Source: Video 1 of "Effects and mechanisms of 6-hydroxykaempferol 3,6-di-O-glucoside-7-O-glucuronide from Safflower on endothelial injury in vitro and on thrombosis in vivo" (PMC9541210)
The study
The authors test HGG, a flavonol glycoside (6-hydroxykaempferol type) from Safflower florets, on cultured human endothelial cells and in a zebrafish larval thrombosis model. Wild-type AB embryos were pretreated with HGG or aspirin (positive control). At 72 h post-fertilization, all except controls received 3 µM phenylhydrazine (PHZ), a chemical used to induce thrombosis, with the same drug for 24 h at 28.5 °C. Control and model groups received DMSO.

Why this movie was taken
To view live larvae from each group by microscopy. Six labelled panels: top row Control, Model (PHZ), Aspirin 100 µM; bottom row HGG 1, 10 and 100 µM (with PHZ). The images look like transmitted light; no fluorescent marker is described. A red arrow in each panel marks one region; the file does not label it, but it is probably the heart, whose red blood cells the paper scores. The text's video numbering does not clearly match this view. No clock, frame interval or scale is given.

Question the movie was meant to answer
Do the treatment groups differ in the marked region, in its appearance, movement or blood?

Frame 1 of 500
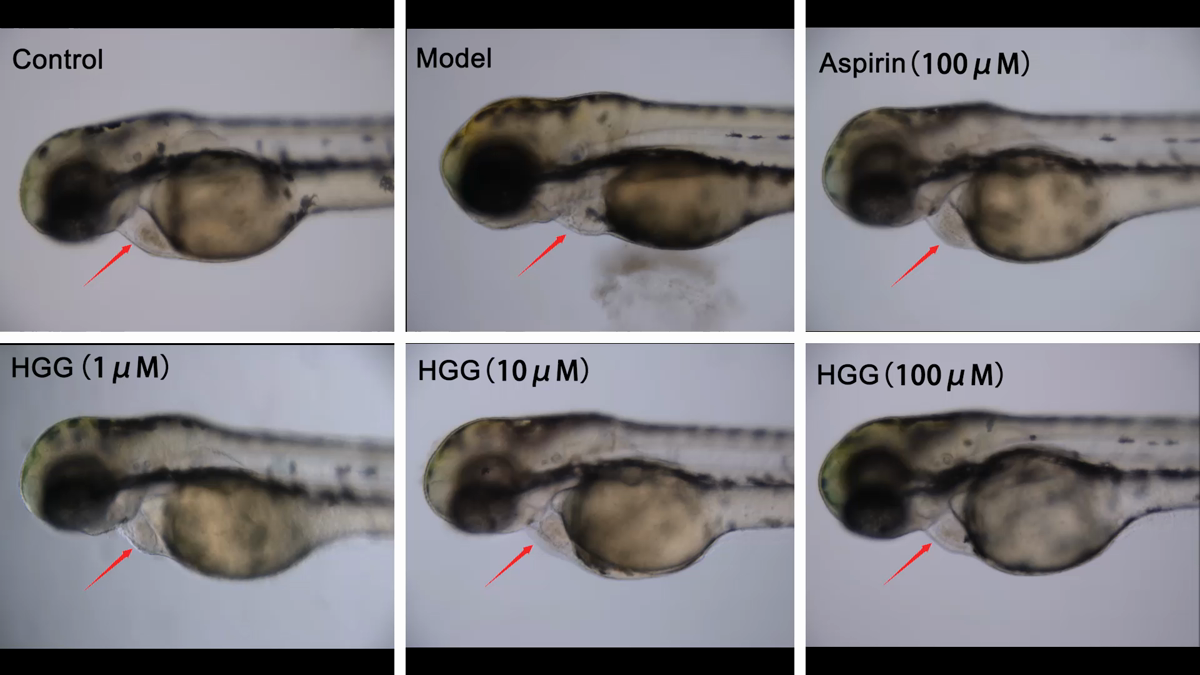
Each panel shows the head and trunk of a living zebrafish larva, probably about four days old, with the heart lying beneath the throat, between the eye and the yolk. The heart has one atrium and one ventricle. Venous blood sweeps over the yolk into the atrium, and the ventricle drives it forward to the gills, head and trunk. Haemoglobin in the nucleated red cells absorbs light, so a well-filled heart can look tinted even without a label.

PHZ oxidises haemoglobin and damages red cells. In other work on PHZ-treated larvae, red cells collected in the tail vein, tail flow slowed and the heart held less blood [PMC7164150]. Haemolysis alone could also thin the blood, so a pale heart would not prove a clot. The comparison asks whether aspirin or HGG preserves cardiac filling.

The groups already differ in visible heart content. The control chamber beside the yolk holds a clear mottled pool, probably red cells; the 10 and 100 µM HGG hearts are faintly tinted, and a thin internal boundary at 1 µM HGG is probably a chamber wall. The Model larva's region shows no such pool. It has fine surface speckles and a branched dark spot, probably skin texture and a pigment cell, and the aspirin larva's heart region is finely speckled too, so grain alone does not indicate PHZ injury. One still of one larva per group cannot reveal beating or flow.

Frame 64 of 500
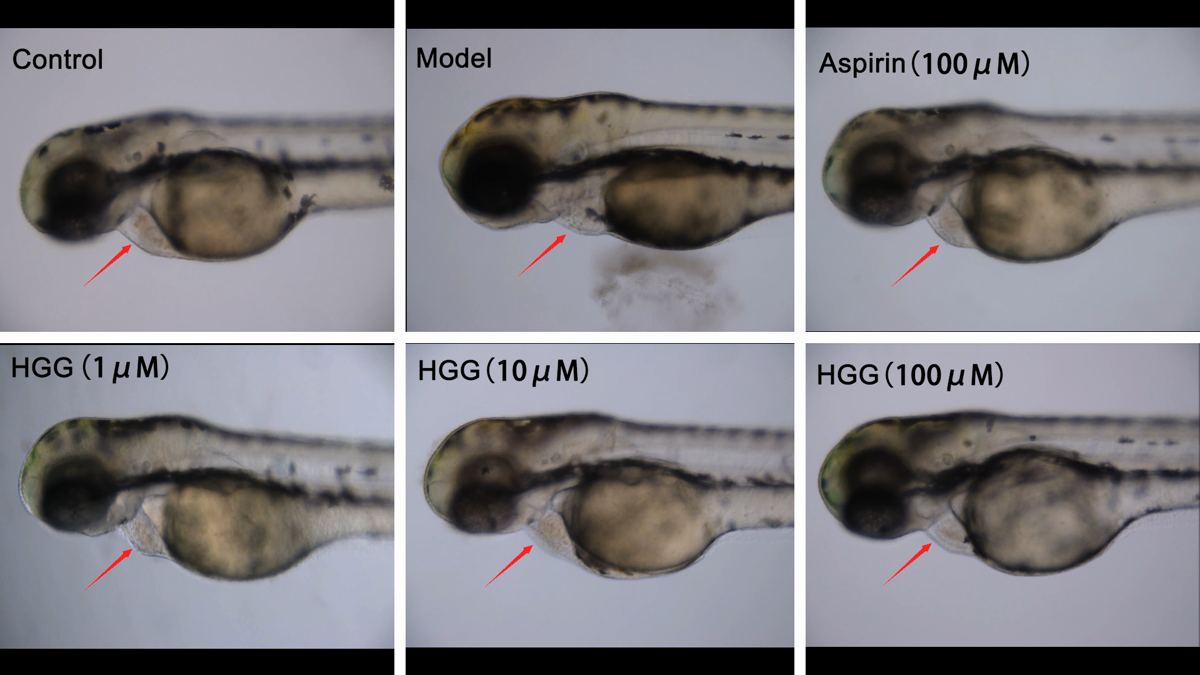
All six hearts are beating, including the PHZ-only Model heart. Each heart region changes rhythmically while eye and yolk stay almost still: about once every 14 frames in the control, Model and aspirin larvae, 11 to 12 at 1 µM HGG, 17 to 18 at 10 µM and 10 to 11 at 100 µM. In zebrafish generally, pacemaker cells at the venous inlet start each beat, and the atrium contracts before the ventricle [PMC8771564]. Without a clock or a known common recording speed, these are only relative rates.

The control shows blood crossing the heart. Red cells gather beside the yolk in what is probably the atrium, contract into a compact pool, then appear in the chamber nearer the throat, probably the ventricle, which fades as the first refills. At 100 µM HGG a fainter pool makes the same move. At 1 and 10 µM HGG a finely grained chamber widens and narrows.

The Model heart moves its walls and overlying tissue slightly, but no tinted pool travels through it. That separates a working pump from its load of red cells, though its chambers are poorly outlined. The aspirin heart pulses faintly while its focus drifts, so these single larvae cannot rank protection.

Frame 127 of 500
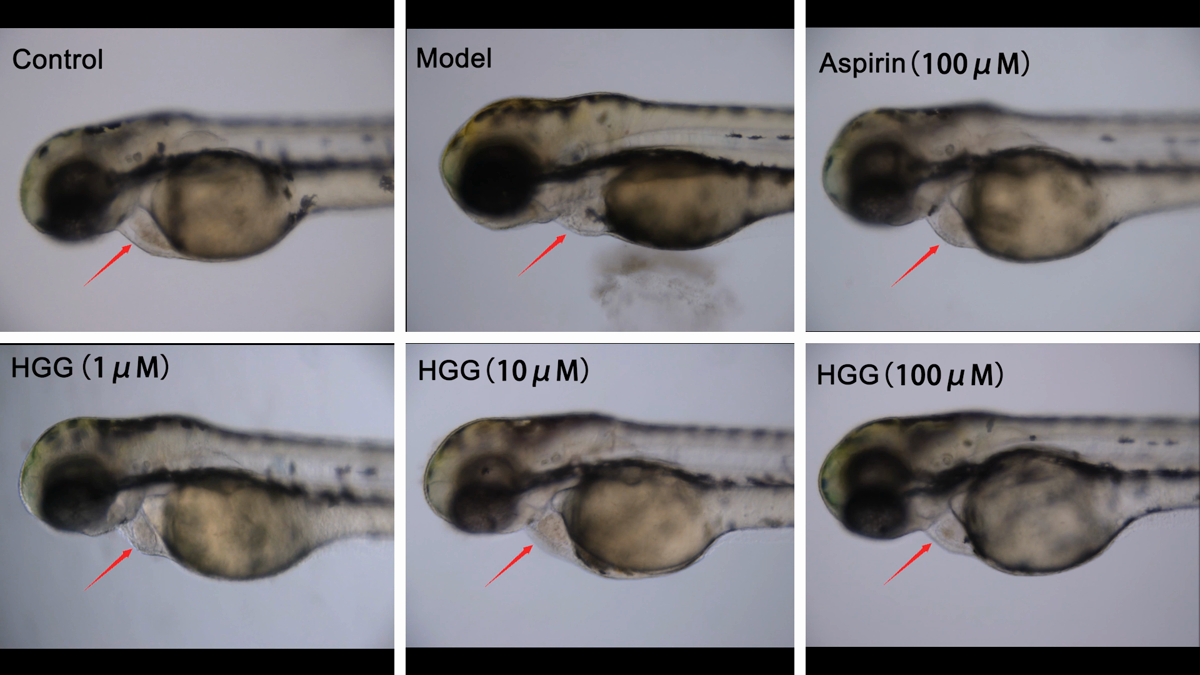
The 10 µM HGG heart pauses. It had been beating about every 17 to 18 frames, but two successive contractions are now separated by about 27 frames, around frames 90 to 117. Between them the chamber fills, stays broad and speckled with tint, and hardly moves, so this is a prolonged relaxation rather than a stuck contraction. The pacemaker may have fired late or an impulse may have failed to spread; an effect of HGG, PHZ, mounting or individual variation cannot be told apart in one larva. The other five hearts keep an even rhythm.

The control atrium, pale and spread along the yolk at the end, is taking in its next load of red cells. At 100 µM HGG the faint pool still shifts between the two chambers, and at 1 µM the chamber wall ends drawn in, each heart being caught at its own point of the cycle.

The outer edge hardly moves while the contents do, so it is probably the pericardial wall and overlying skin, with the heart contracting inside that fluid-filled sac. The Model heart also keeps beating, but without a visible tinted pool. Beating alone therefore does not demonstrate protection from thrombosis.

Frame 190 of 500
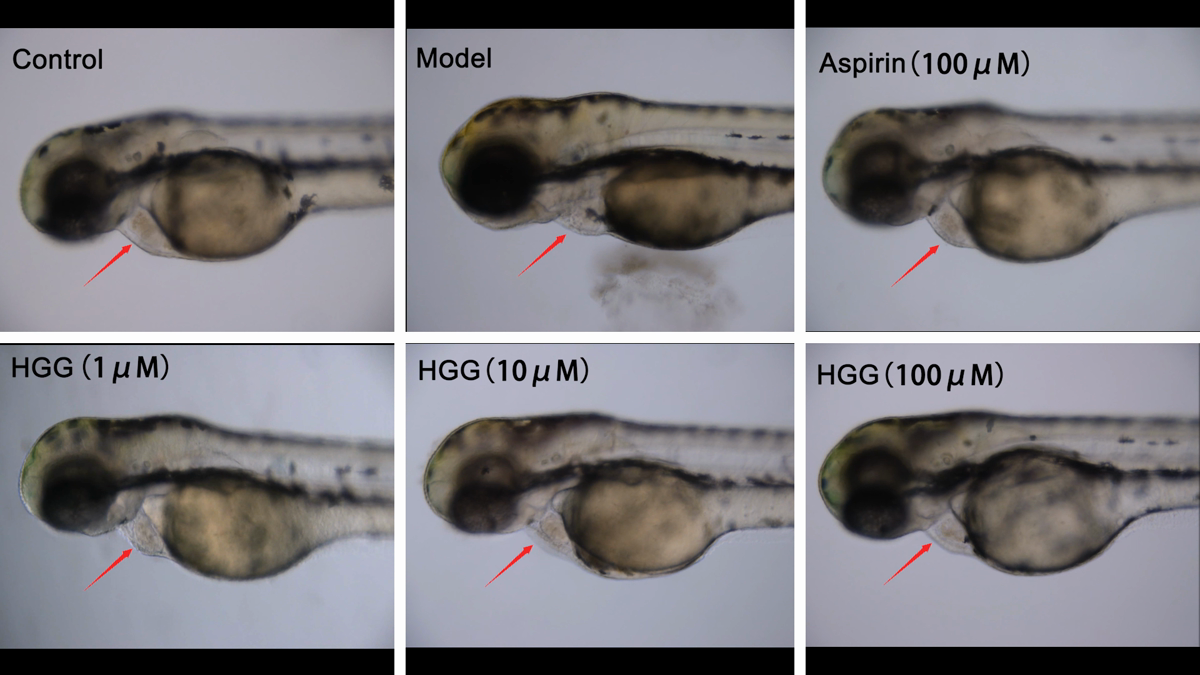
The control atrium has just emptied into the ventricle. At frame 186 its red cells form a compact, dark pool beside the yolk; by frame 190 that chamber is nearly clear and the tint fills the chamber nearer the throat, while a few cells enter again at the yolk margin. The red cells have moved forward through an open passage, and one chamber fills as the other empties. A clot fixed in the atrium should have stayed as a dark mass, so this argues for mobile blood.

The 1 µM HGG chamber ends full, with fine, faintly tinted grain that may include blood cells. At 100 µM HGG a fainter pool alternates between the two chambers, and the 10 µM heart has returned to regular beats about 18 frames apart after its pause. The aspirin heart region also darkens and pales weakly with each beat.

The Model heart beats as regularly as the control, at nearly the same number of frames per beat, but no tinted pool travels through it. Fewer circulating red cells after PHZ could explain that, although poor chamber visibility could hide a dilute load, so the treatments still cannot be ranked.

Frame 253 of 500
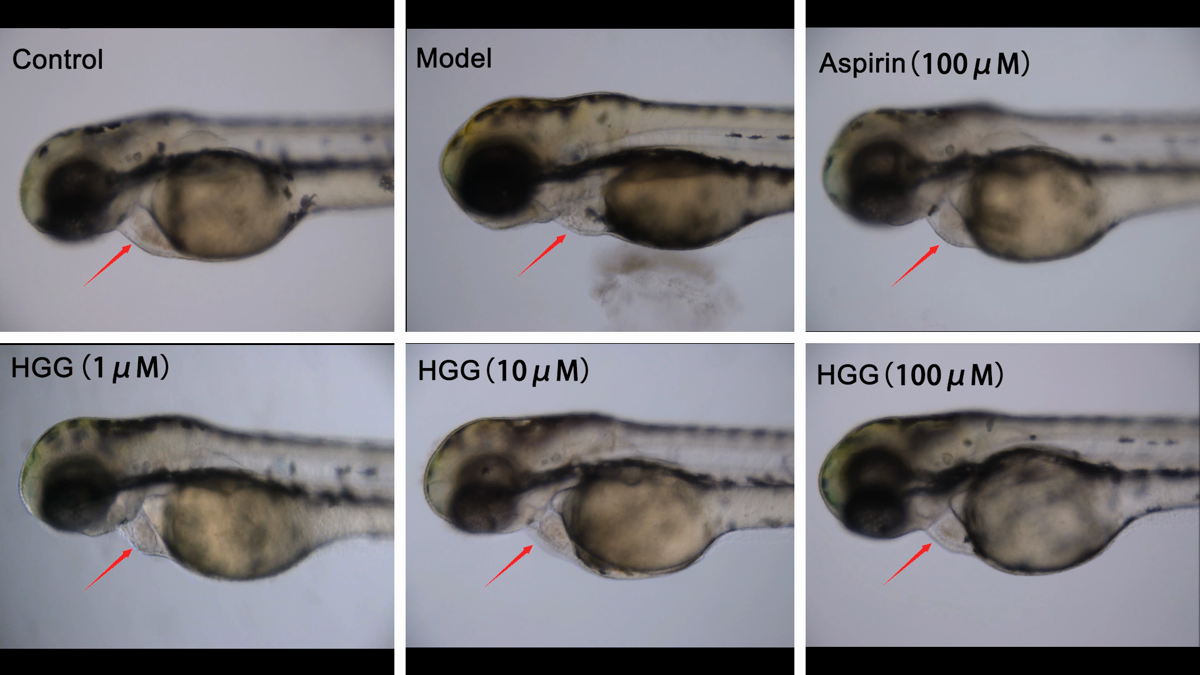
The 10 µM HGG heart pauses a second time. Two contractions are about 28 frames apart, around frames 207 to 235, against 17 to 19 for its usual beats; the gap just before was also normal. A repeated isolated long relaxation suggests an occasional missed or delayed beat rather than a steadily slow heart. Its cause remains unknown. The other hearts show no such gap.

The control keeps passing red cells from atrium to ventricle. Its atrial pool is compact at frame 243 and, one beat later at frame 253, is paler and spread along the yolk because the chamber is partly refilled. The 1 µM HGG chamber ends drawn in, and the faint pool at 100 µM continues to cross from one chamber to the other.

The Model heart's walls and speckled surface rock with each beat while the eye and yolk hold nearly still. The dark spot beside the yolk stays dark and moves only slightly, so it is probably a pigment cell carried by the heartbeat rather than a pool of blood. No tinted load visibly fills and empties here, which fits red-cell loss after PHZ, though poor chamber visibility could hide some cells.

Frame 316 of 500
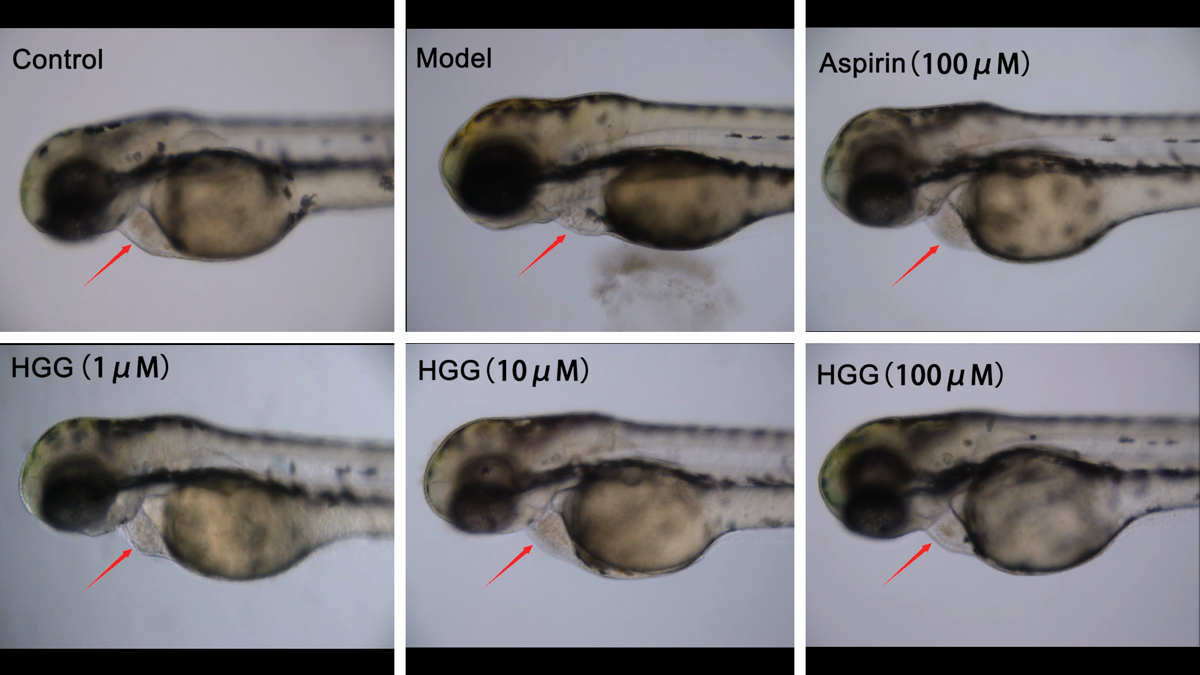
The control ventricle has just been filled. At frame 316 the tint lies in the chamber nearer the throat, the atrium beside the yolk is nearly clear, and a few red cells are entering it at the yolk margin. The heart has repeated the same forward transfer through each beat of this stretch, so its red cells move on rather than lodging in place.

The 1 µM HGG chamber ends broad and finely grained, close to its fullest shape. The 10 µM heart is back to beats of 16 to 18 frames, and the 100 µM heart keeps its faster rhythm with a faint pool crossing between chambers. The Model heart beats steadily but still shows no tinted pool passing through.

The aspirin larva appears to change most, but mainly because the focal plane has moved: pigment cells over the yolk and along the trunk sharpen together. Its heart region now looks evenly grey and finely grained, probably from overlying skin or pericardial wall, yet it still darkens and pales weakly with each beat. The grain is therefore not evidence of a clot or arrest, and it shows how focus can alter texture over a beating heart.

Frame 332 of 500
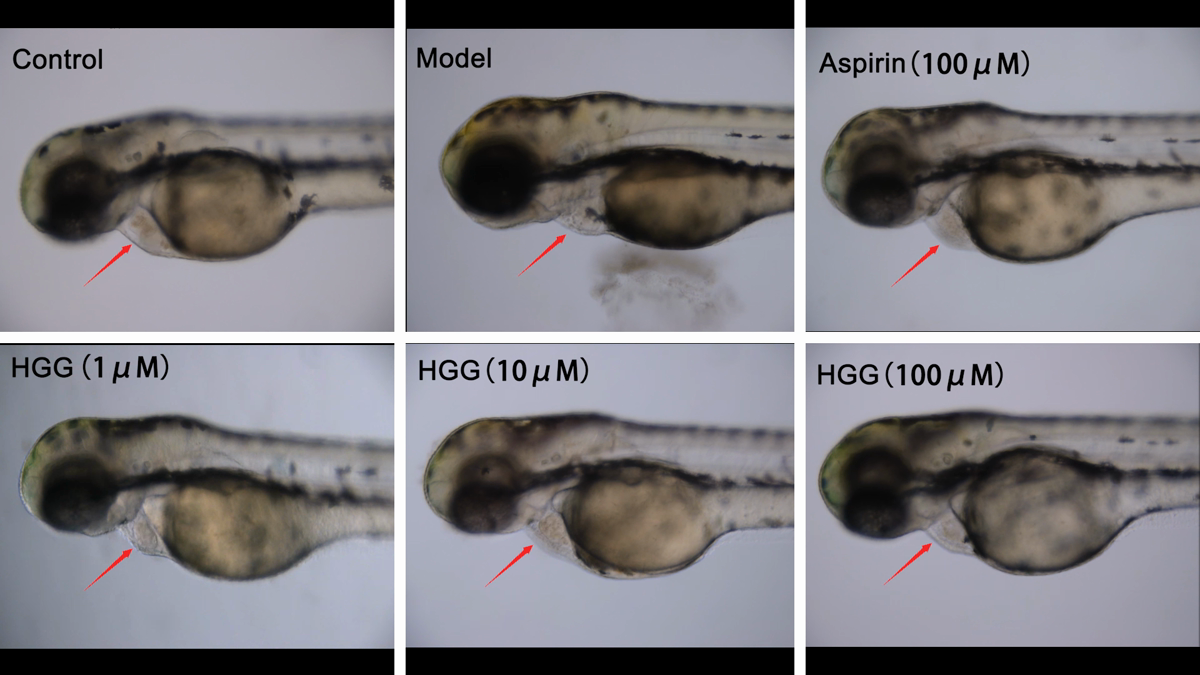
The control heart completes a full beat in this short stretch. The ventricle that was full at the start empties while the atrium fills beside the yolk; by frame 328 the atrial pool is compact, and at 329 it has moved into the ventricle. At the end the ventricle is still tinted and a few separate dark dots, probably single red cells or small groups, are entering the atrium at the yolk margin. The atrium thus begins to refill while the ventricle still holds its load.

The Model heart beats too, moving its walls and surface speckles slightly. The dark spot beside its yolk stays dark and branched throughout, as a pigment cell would, and shifts only with the beat. What this larva lacks is a visible moving red-cell pool, not a heartbeat; PHZ may have left the pump working while reducing the cells it carries.

The 1 µM HGG chamber goes from full to drawn in, passing through one more full state. At 100 µM a faint pool empties and begins to collect again, while the 10 µM heart's tinted specks shift within a changing outline. The aspirin heart region varies weakly with its beat. None of this ranks protection.

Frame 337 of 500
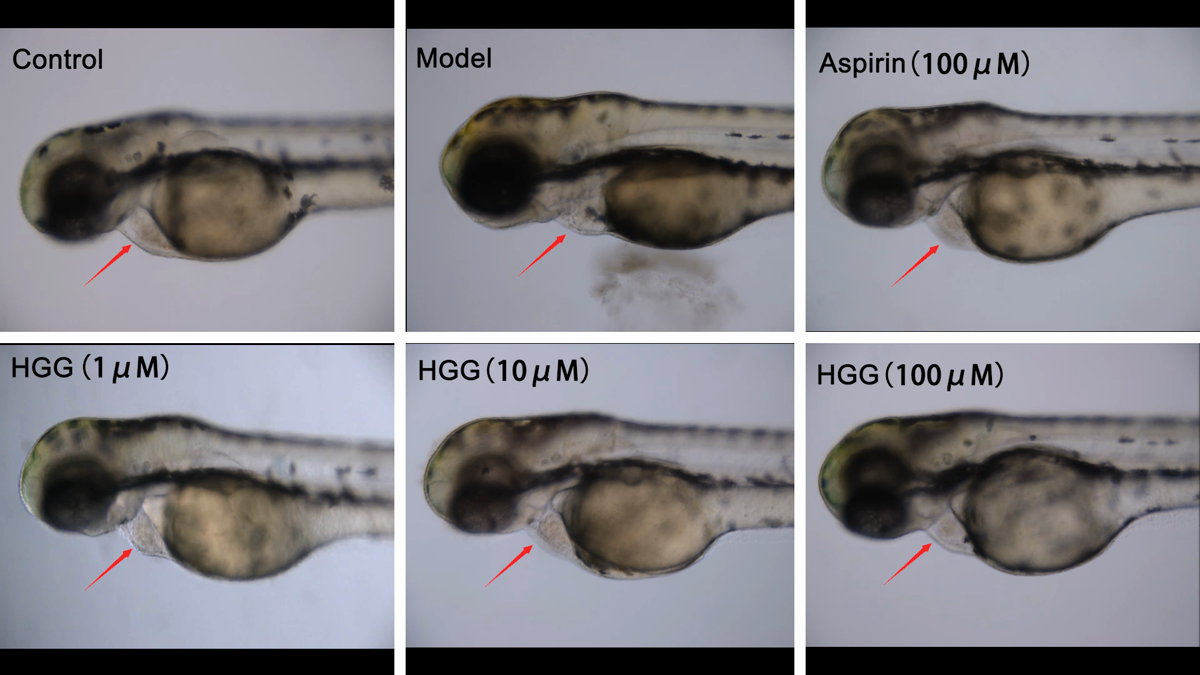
The control ventricle empties while the atrium fills. Over these five frames the tint nearest the throat thins out, and red cells that had just entered at the yolk margin spread into a broad band beside the yolk. Blood is probably leaving the ventricle for the gill arteries as venous blood enters the relaxed atrium, so the two chambers run out of step. In other zebrafish larvae, atrial and ventricular calcium also rise and fall alternately, allowing the ventricle time to fill [PMC8771564].

The 1 µM HGG chamber relaxes. Its finely grained area widens from a narrow, drawn-in shape until it nearly reaches the pericardial edge. Lamp or exposure brightness rises in this panel during the change, so the outline, not the paler shade, is the evidence for filling.

At 100 µM HGG a faint pool gathers beside the yolk and rounds up as its chamber contracts. The 10 µM chamber begins to contract and its tinted specks rearrange. The Model heart makes small wall movements without a tinted pool, and the aspirin region changes only weakly. These five frames cover about a third of a beat in the Model and aspirin larvae, so little change there does not mean arrest.

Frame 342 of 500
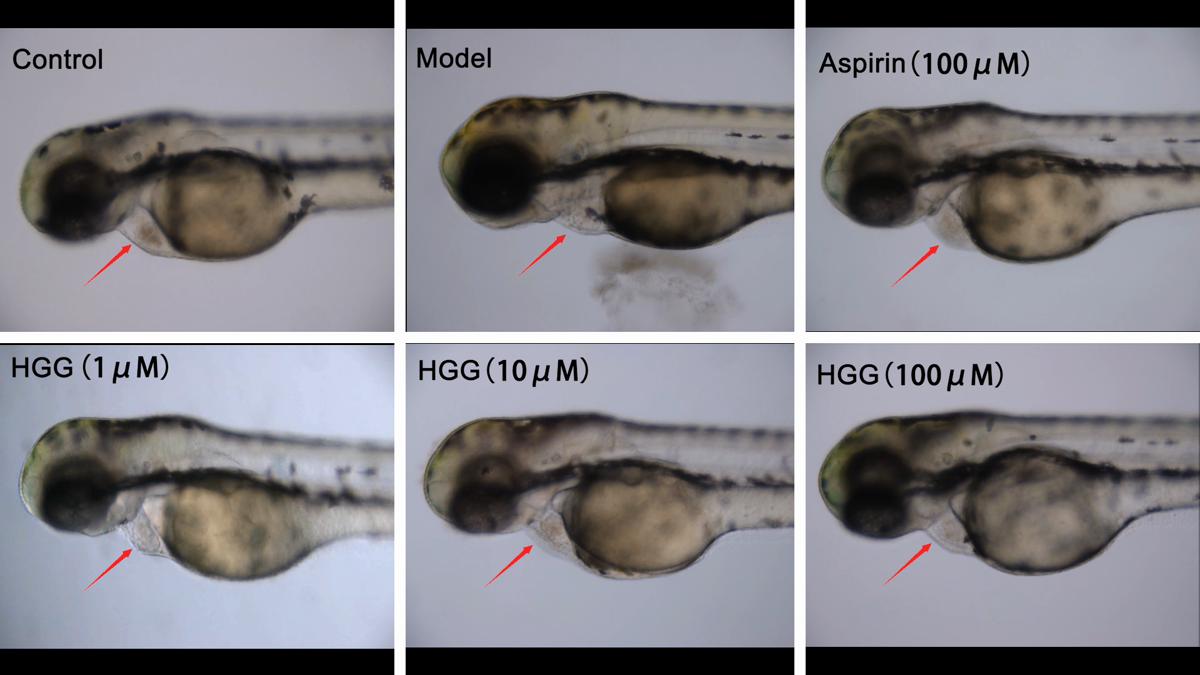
The control atrium finishes filling and starts to contract. The band of red cells beside the yolk thickens, draws away from the yolk margin and becomes a compact, dark pool, while the ventricle nearer the throat stays almost clear. With the preceding ventricular emptying, this places the heart just before the next forward transfer. So quick a refill needs an open inlet and mobile cells, not a fixed clot.

The 1 µM HGG chamber moves the other way: it is at its fullest at the start and then narrows over several frames, opening a gap at the pericardial edge. At 100 µM HGG the rounded pool near the yolk passes toward the throat and fades, leaving the first chamber to refill. The 10 µM chamber contracts and its tint becomes more compact.

The Model heart continues its small wall movements. The dark spot beside its yolk remains in place and equally dark, so it does not report a filling cycle. The aspirin heart region changes weakly under its grainy cover. The hearts are at different points of their beats, so comparing them over so few frames cannot rank protection.

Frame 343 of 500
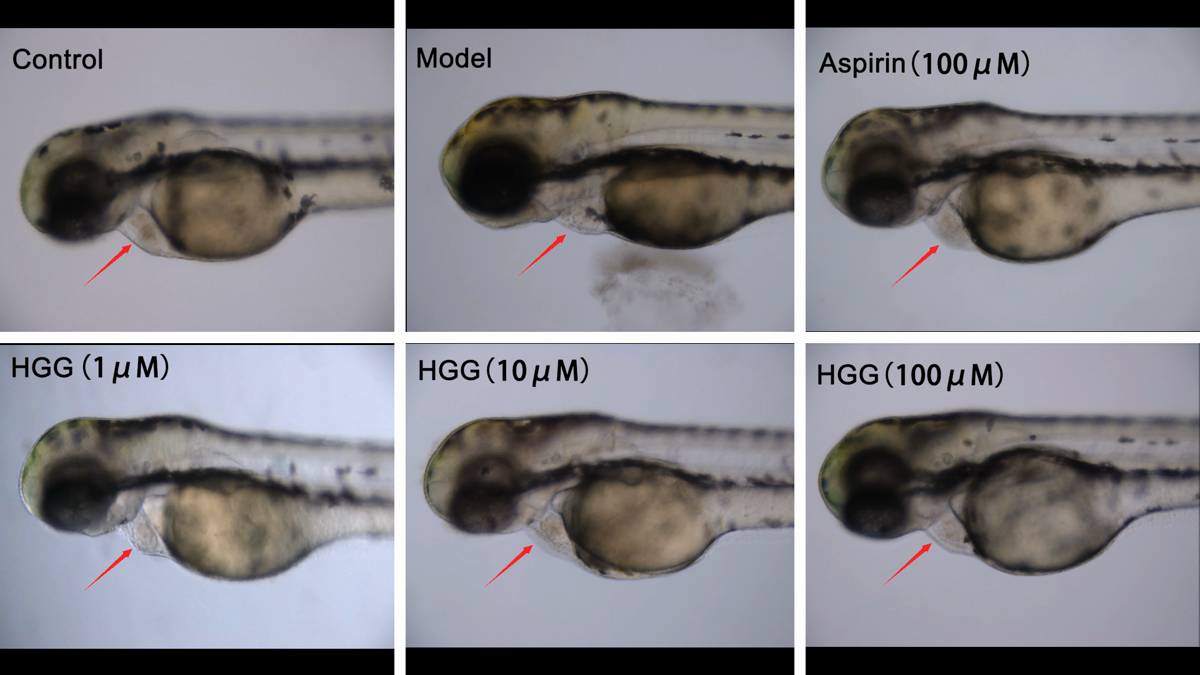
The control atrium contracts and drives its red cells into the ventricle. In one frame step the pool draws away from the yolk, leaving that end of the atrium clear, while tint appears in the chamber nearer the throat that was almost empty a moment before. The cells still in the atrium form a compact, rounded mass next to the boundary between the chambers. Their loss from one side as they appear on the other points to an open atrioventricular passage rather than a simple change of shade, although no valve leaflet can be seen.

So abrupt a shift fits a nearly synchronous atrial contraction, as expected when excitation spreads through coupled heart muscle cells, followed by ventricular filling. It is direct evidence of mobile blood in the control.

The 1 µM HGG chamber narrows a little further, continuing a contraction already under way over the previous frames, and a gap widens between it and the pericardial edge. The panel is also brightening, which exaggerates how pale that gap looks. The 100 µM pool shifts slightly as its yolk-side chamber fills, while the Model, aspirin and 10 µM hearts show no distinct change in this single step; it is too short a fraction of a beat to mean arrest.

